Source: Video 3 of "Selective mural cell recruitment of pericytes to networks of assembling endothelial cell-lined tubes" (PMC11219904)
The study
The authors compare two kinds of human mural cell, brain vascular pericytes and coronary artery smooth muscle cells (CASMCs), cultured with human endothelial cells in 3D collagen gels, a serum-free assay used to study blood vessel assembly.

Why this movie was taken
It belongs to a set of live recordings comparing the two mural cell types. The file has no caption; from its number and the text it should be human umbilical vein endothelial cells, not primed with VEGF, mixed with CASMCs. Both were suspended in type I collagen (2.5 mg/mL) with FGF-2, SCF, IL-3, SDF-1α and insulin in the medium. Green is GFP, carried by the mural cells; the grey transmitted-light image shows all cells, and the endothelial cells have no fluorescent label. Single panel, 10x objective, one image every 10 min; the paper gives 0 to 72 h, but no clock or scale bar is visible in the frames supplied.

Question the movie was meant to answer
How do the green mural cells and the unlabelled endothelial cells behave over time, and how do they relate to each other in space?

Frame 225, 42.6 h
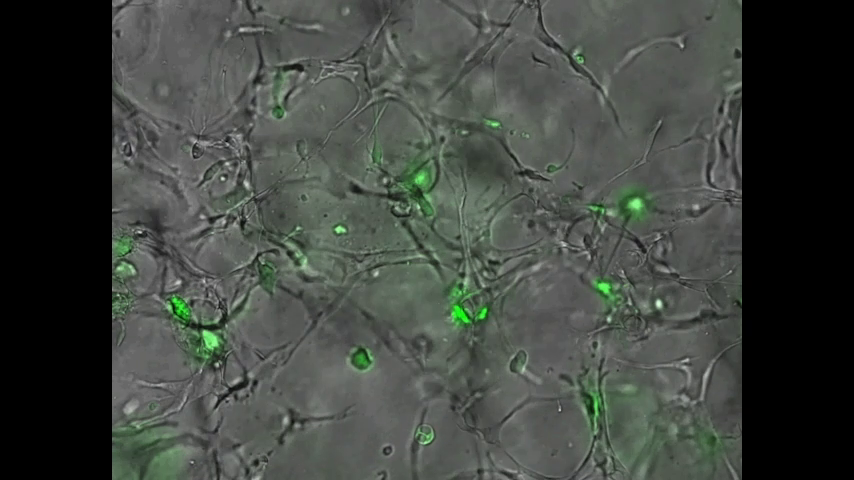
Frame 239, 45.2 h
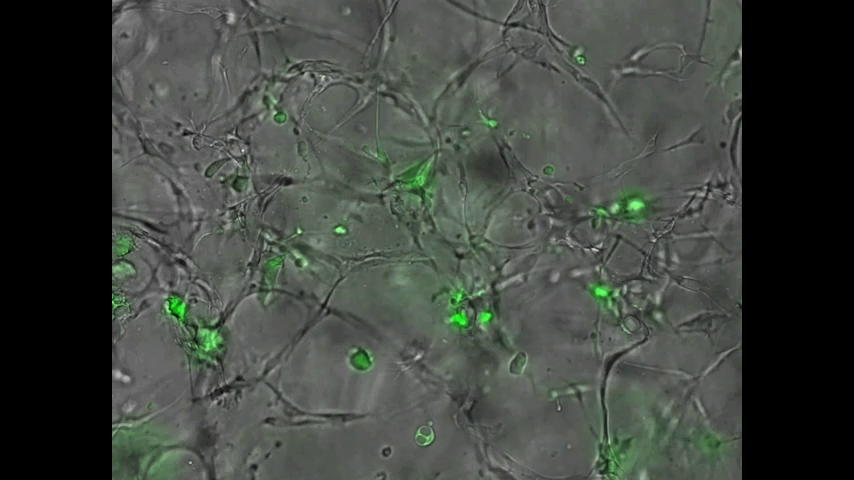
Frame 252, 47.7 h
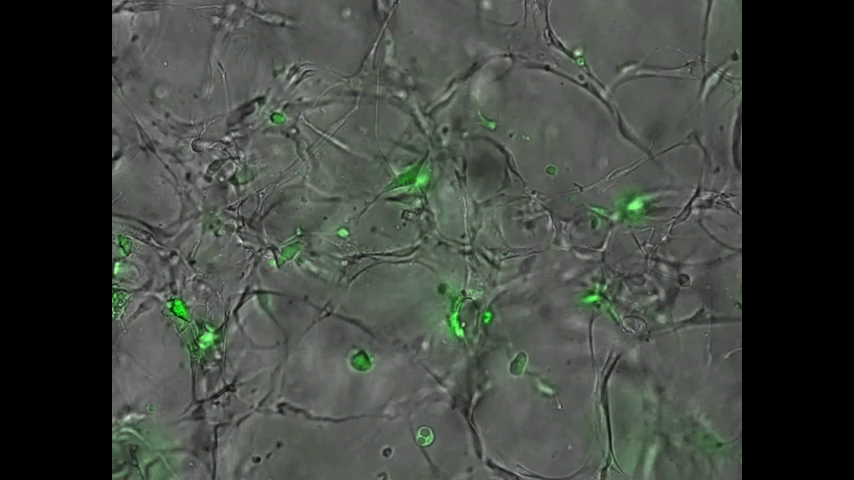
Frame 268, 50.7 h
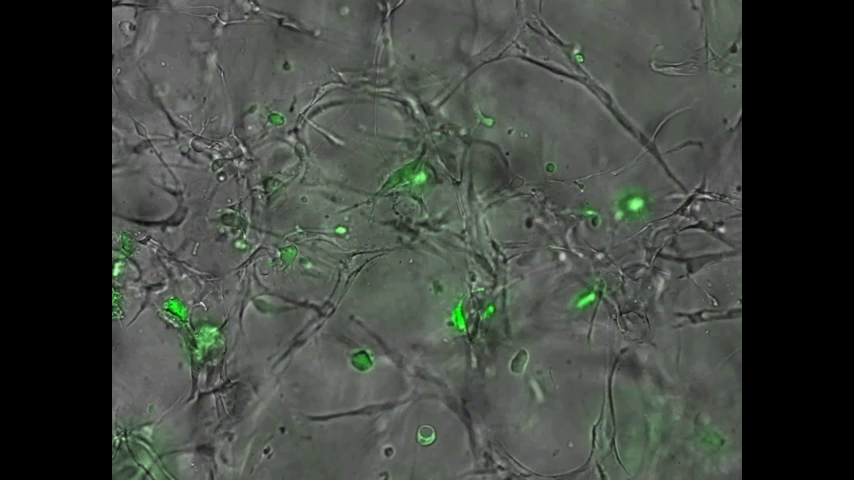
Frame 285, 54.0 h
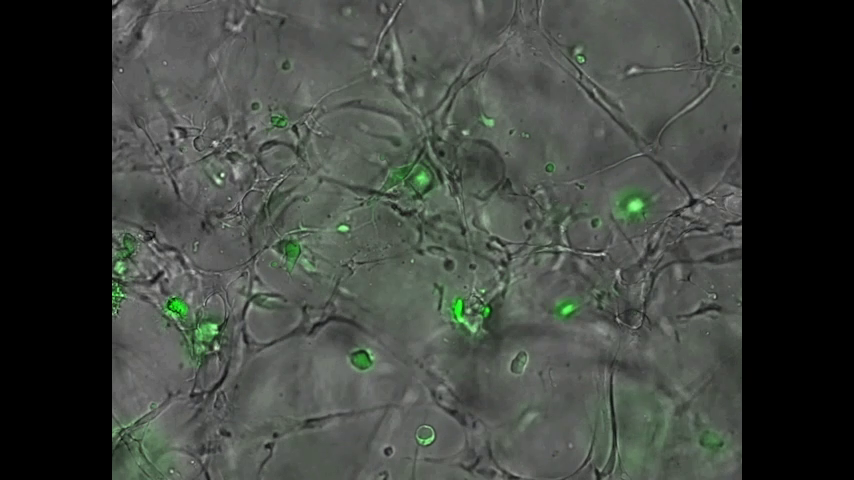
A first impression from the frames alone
A clear oval between two fixed mural-cell lobes narrows and reopens where an endothelial cord enters. Seen: from about 41 h GFP lies in two lobes either side of a clear space. The space is oval at 49 h, narrow at 50.7 h, filled with small round bodies at 51.3-54 h, oval again by about 57 h, and a smooth-edged oval at 65.7-72 h. The lobes keep roughly the same spacing while a cord attaches above and another leaves below. Known: mural cells normally lie on the outer surface of tubes. Inference: this could be endothelial tissue held between two mural contact points, possibly with an opening that fills and empties. Reopening after the trunk thinned makes a simply shrinking vacuole less likely. A mural-cell vacuole or a collagen-free pocket remains possible.

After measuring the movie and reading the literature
Clear pocket beside one muscle cell closes, reopens
In a gel of human vessel-forming cells, one clear smooth-walled pocket lying between two green parts of a muscle cell closed or filled with granular material and then cleared again twice within about a day; what forms its wall is not known.

What cannot be tested comes first: this movie has no endothelial label, depth information or fluid tracer, so neither the wall of the clear oval nor the cause of its changes can be identified.

What is seen, at 1 site in 1 movie, is an oval that closes or fills and then reopens twice. One bright smooth muscle cell changes from a lump into a U around granular material by about 38 h and then appears as two lobes. A smooth-rimmed clear oval appears between them at about 43 h. It is wide at 47-49 h, slit-like near 50.5 h, granular at 53-54.5 h and clear at 56-58.7 h. It shrinks, is granular at 61.6-63.5 h, and reopens within about 0.7 h to a large clear oval at 64-67 h. The first reader missed this second closure. Texture in a fixed patch broadly follows the sequence while a static object stays nearly flat, but late in the second closure the texture is no higher than in an earlier clear phase.

The claim that the lobes are fixed does not hold: their separation runs from 24.6 to 36.7 px. It would be tempting to say that they move with the cavity, and overall the two correlate (rho -0.68). Event by event they do not: separation fell in the first closure, but not in the second or in the brief shrinkage at 70 h. I do not claim mechanical coupling.

A stage or focus step falls at frame 266, inside the first narrowing, so the slit stage is partly suspect. The granular phases and the second reopening have no such step. Only 322 frames are distinct, so hours are approximate.

The late rim has GFP near background away from the lobes, whereas a dim vacuolated GFP cell usually shows a rim; in the first opening, however, rim GFP is raised. An endothelial vacuole or lumen is the best single reading (0.45), but a mural vacuole or wrapped dying cell (0.3), a matrix pocket (0.15) and focus or overlying cells (0.1) remain.

No other movie of the 4 opened repeats it fully. Video 4 has one related bubble that dents a GFP cell; pericyte movies were viewed only coarsely.

The paper's passages and Figures 4 and 5 say nothing of such cavities. Vacuoles building endothelial lumens are well known, and collapse of transient rings before stable lumens is described in zebrafish. What is left is one hours-long, flow-free instance beside a smooth muscle cell: a modest new case, needing CD31, confocal stacks and dextran.

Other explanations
1. Vacuole or phagosome of the mural cell, or a wrapped dying cell (0.3). For: the mural cell surrounds granular material at 30-38 h; raised rim GFP at frame 255; a nearby isolated weak-GFP cell carries a growing clear vacuole. Against: rim GFP near background in frames 340-376.
2. Collagen-free pocket or tunnel that cells enter and leave (0.15). For: granular contents come and go, cords attach above and below. Against: a sharp rim that shrinks as a unit at 59-61 h.
3. Focus, drift or a cell crossing out of focus (0.1). For: real step at frame 266; bodies above or below cannot be excluded without z. Against: static objects unchanged at 53-54 h and 61.6-64 h.
4. A loop of cord around intact collagen: unlikely; larger loops in the field are thick-walled, though they were not measured.

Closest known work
Nearest opened: PMC11564304 (passages): zebrafish; transient junctional rings constrict and collapse before stable luminal pockets. Same: a small opening collapses before a stable one. Differs: in vivo, endothelial junctions, no smooth muscle cell.
PMC7307772 (passages; same laboratory): HUVEC vacuoles form and fuse into lumens in 3D, with live movies; collapse after microtubule loss or cytokines. Differs: no mural cup, no spontaneous close-and-reopen in passages read.
PMC5598984 (passages): vacuole fusion builds lumens; Src blockade collapses tubes.
PMC9944300 (passages): model of giant vacuoles growing and collapsing with pressure, over minutes.
LEFT AS NEW: one instance, over hours and without flow, next to a smooth muscle cell. PMC2688382, PMC8452600 and PMC3899873 were seen as abstracts only.

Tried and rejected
Coupling of lobe spacing to the cavity: an overall correlation exists but fails event by event (1 of 3), so rejected as a claim. Automatic rim tracing failed. Bridge GFP against spacing (rho -0.78) is confounded by a long decline in that window and passing glow. Lobe separation could not be measured before 43 h because the lobes were merged. Printed p-values are not used (autocorrelated frames, one site).

